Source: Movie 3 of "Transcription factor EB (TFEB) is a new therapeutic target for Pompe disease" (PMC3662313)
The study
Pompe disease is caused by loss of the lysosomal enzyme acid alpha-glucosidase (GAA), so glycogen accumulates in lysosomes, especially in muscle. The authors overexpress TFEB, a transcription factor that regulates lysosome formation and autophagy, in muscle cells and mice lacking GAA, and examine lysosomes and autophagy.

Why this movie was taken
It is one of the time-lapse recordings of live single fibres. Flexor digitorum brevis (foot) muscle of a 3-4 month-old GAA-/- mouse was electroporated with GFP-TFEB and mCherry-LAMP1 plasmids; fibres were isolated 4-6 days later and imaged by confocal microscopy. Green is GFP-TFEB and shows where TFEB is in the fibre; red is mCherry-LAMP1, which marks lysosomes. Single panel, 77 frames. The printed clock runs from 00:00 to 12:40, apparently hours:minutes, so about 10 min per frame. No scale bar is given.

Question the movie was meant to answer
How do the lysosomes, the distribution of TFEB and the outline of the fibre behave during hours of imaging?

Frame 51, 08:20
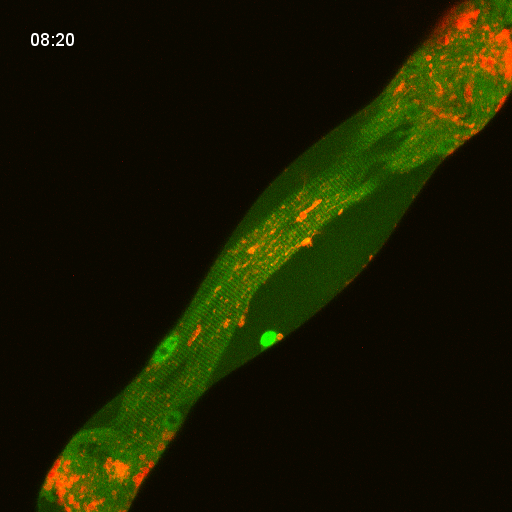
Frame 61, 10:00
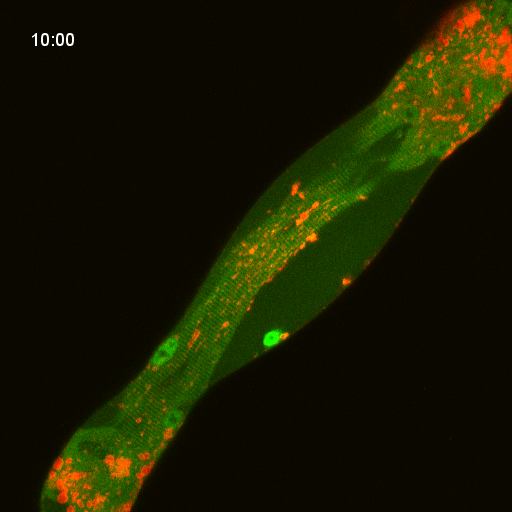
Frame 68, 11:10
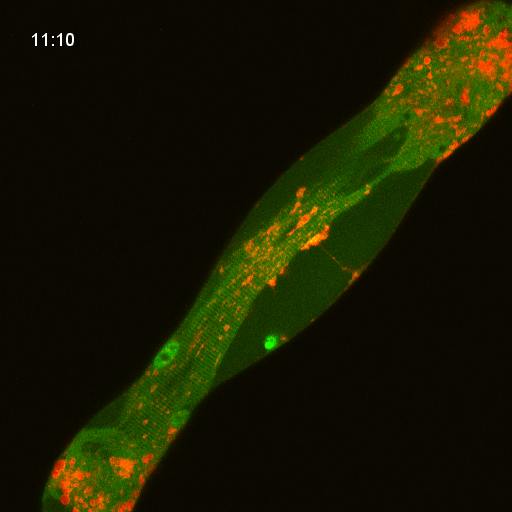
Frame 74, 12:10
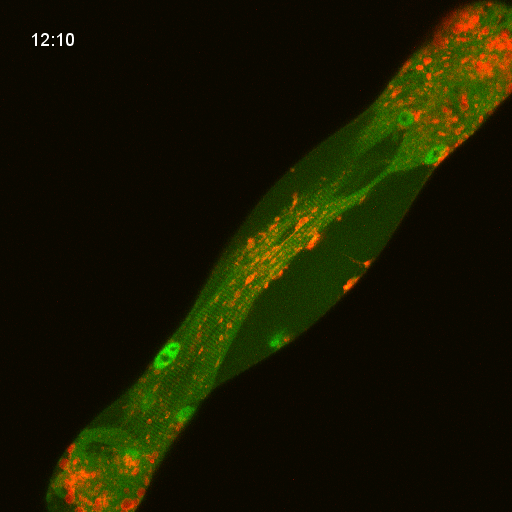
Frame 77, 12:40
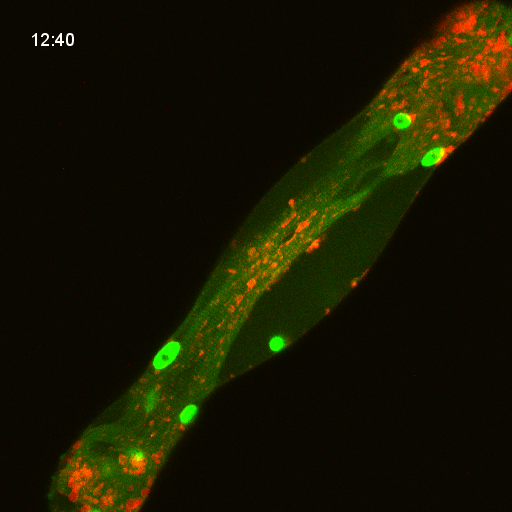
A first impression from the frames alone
A fine beaded LAMP1 strand spans the smooth space and recurs for over an hour. Seen: at 10:40 a body with a thin trailing thread lies in the space, at 11:10 a beaded strand joins the core edge to a body at the sarcolemma, and strands or pieces recur until 12:10, not always on the same line. By 12:10 the remaining piece is attached on the sarcolemmal side and does not reach the core. Known: lysosomes can be drawn into tubules by microtubule motors, and beading can precede fission of a membrane tube. Inference: this may be a very long lysosomal tubule, a chain of small lysosomes on one track, or LAMP1 in a plasma-membrane or T-tubule tether left when the sarcolemma pulled away from the core.

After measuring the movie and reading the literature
Fine lysosomal threads cross a muscle fibre's bleb
In one living Pompe-disease muscle fibre whose surface has lifted off, short-lived thin threads carrying a lysosome marker appear again and again across the gap between the contractile core and the cell surface.

What decides the cause could not be tested: there is no membrane dye, lumen label, microtubule label or fast imaging. What follows separates what is seen from what is inferred, for one fibre only.

In this GAA-deficient fibre the sarcolemma has lifted from the striated core. The broad smooth space between them holds GFP-TFEB signal well above outside background and has a nucleus at its edge, so it is probably cytoplasm without myofibrils. LAMP1 bodies line both borders.

Thin red threads in this space are real. They are seen in 11 of 77 frames, 7 in the reported window and 4 earlier. At 11:10 (frame 68) one of at least 16 um joins the core edge to a body at the sarcolemma, 44 units above a background of 25, against at most 4 in the same search on eight other frames. It carries brighter beads and never falls to background; frame 74 is also continuous, frame 69 nearly so, while 30-38% of the line in 70 and 72 is at background level. Threads change site and anchoring between frames, so these are recurrent events. A line scan ranks 74, 68, 65 and 33 clearly highest, but fainter threads score no better than some frames without one, and lines dimmer than about 15 units would be missed.

Two threads trail from a body (33, 65), one is curved (45) and one branched (19). Between frames 31 and 34 a body near the nucleus appears to pass about 11 um to the core edge. That is one inferred passage, with a frame missing and another body nearby; no outward passage was tracked.

I favour transient LAMP1-positive tubules, about 60%. Residual membrane or T-tubule tethers are the main rival, because LAMP1 reaches the surface in TFEB-treated myotubes. A row of vesicles fits the broken threads. Scan smear is less likely, yet all five profiled threads run in one diagonal sense and frame 65's colours are displaced. Motors and microtubules are inference.

No other movie opened has a comparable space, so repetition and TFEB dependence are untested. Movies 1 and 8 show thin longitudinal LAMP1 lines inside fibres, and Fig. 5B shows similar unremarked lines.

The paper uses this movie for membrane detachment; the passages read and Figs 4, 5, 6, S6 and S8 show no thread across a bleb. Lysosome tubules are known in fly muscle, mouse myoblasts and NRK cells. What remains new is the setting, so interest is modest.

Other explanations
1. Sarcolemma or T-tubule tethers, about 18%. For: most cross the space roughly perpendicular to the fibre; the sarcolemma is faintly red; TFEB puts LAMP1 on the myotube surface. Against: the space exists from frame 1 yet most threads come hours later, at changing sites; one curved, one branched, two on bodies. No dye test.

2. Small separate lysosomes in a row, about 14%. For: beads in 68; 30-38% of the line at background in 70 and 72. Against: 68 and 74 never fall to background; blur still allows a close row.

3. Motion streak during a slow scan with sequential colours, about 6%. For: all five profiled threads run down-right (25-61 degrees), which suits scan-direction smear as well as perpendicular geometry; frame 65 has two green spots flanking one red body, compatible with movement between colours. Against: tail thinner than an unsheared body, curved and branched shapes. The red-green edge offset of the fibre in 33, 65 and 68 (3.0, 3.3, 2.2 px) lies in or near the range of neighbouring frames (2.2-3.3), so the whole fibre did not jolt; this does not test movement of a body alone.

4. Debris fibre outside the cell, about 2%. Against: LAMP1-red, ends at core or sarcolemma, confined to the space.

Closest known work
Nearest, PMC4574298 (opened, passages read): dynamic tubular lysosome network in Drosophila muscle with extension, retraction, fusion and fission (abstract); nocodazole abolishes it. Same: lysosome tubules in live muscle. Differs: fly larva, extended network, Spinster label, no detached membrane.

PMC7773396 (opened, passages read): autophagic lysosome reformation tubules, hyperextended in INPP5K-depleted mouse myoblasts. Differs: tubule evidence in the passages read is from myoblasts.

PMC4823757 (opened, passages read): kinesin-1 pulls tubules from large LAMP1-mCherry autolysosomes in NRK cells and in vitro. Differs: cell type, no bleb.

PMC6697732 (abstract only): WHAMM and actin in autolysosome tubulation.

Left as new: LAMP1 threads of up to about 16 um across myofibril-free cytoplasm under lifted sarcolemma, in one adult mouse fibre.

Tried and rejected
The first mask script returned nothing; the second was dominated by sarcolemmal spots and core edge and was discarded. The frame 33 profile was misplaced (green -26) and is unused; frame 65's null search was contaminated (up to 33 against +38), so 65 rests on images and the scan. My first axial profile took a maximum of three samples and overstated continuity; redone in a check, it weakened frames 70 and 72. The earlier claim of two-way shuttling was withdrawn because no outward passage was tracked. The scan gave scores of 10-12 in frames 2, 5 and 12 without a confirmed thread. TFEB dependence not claimed: control movie 2 has no wide bleb in sampled frames. Splicing rejected.

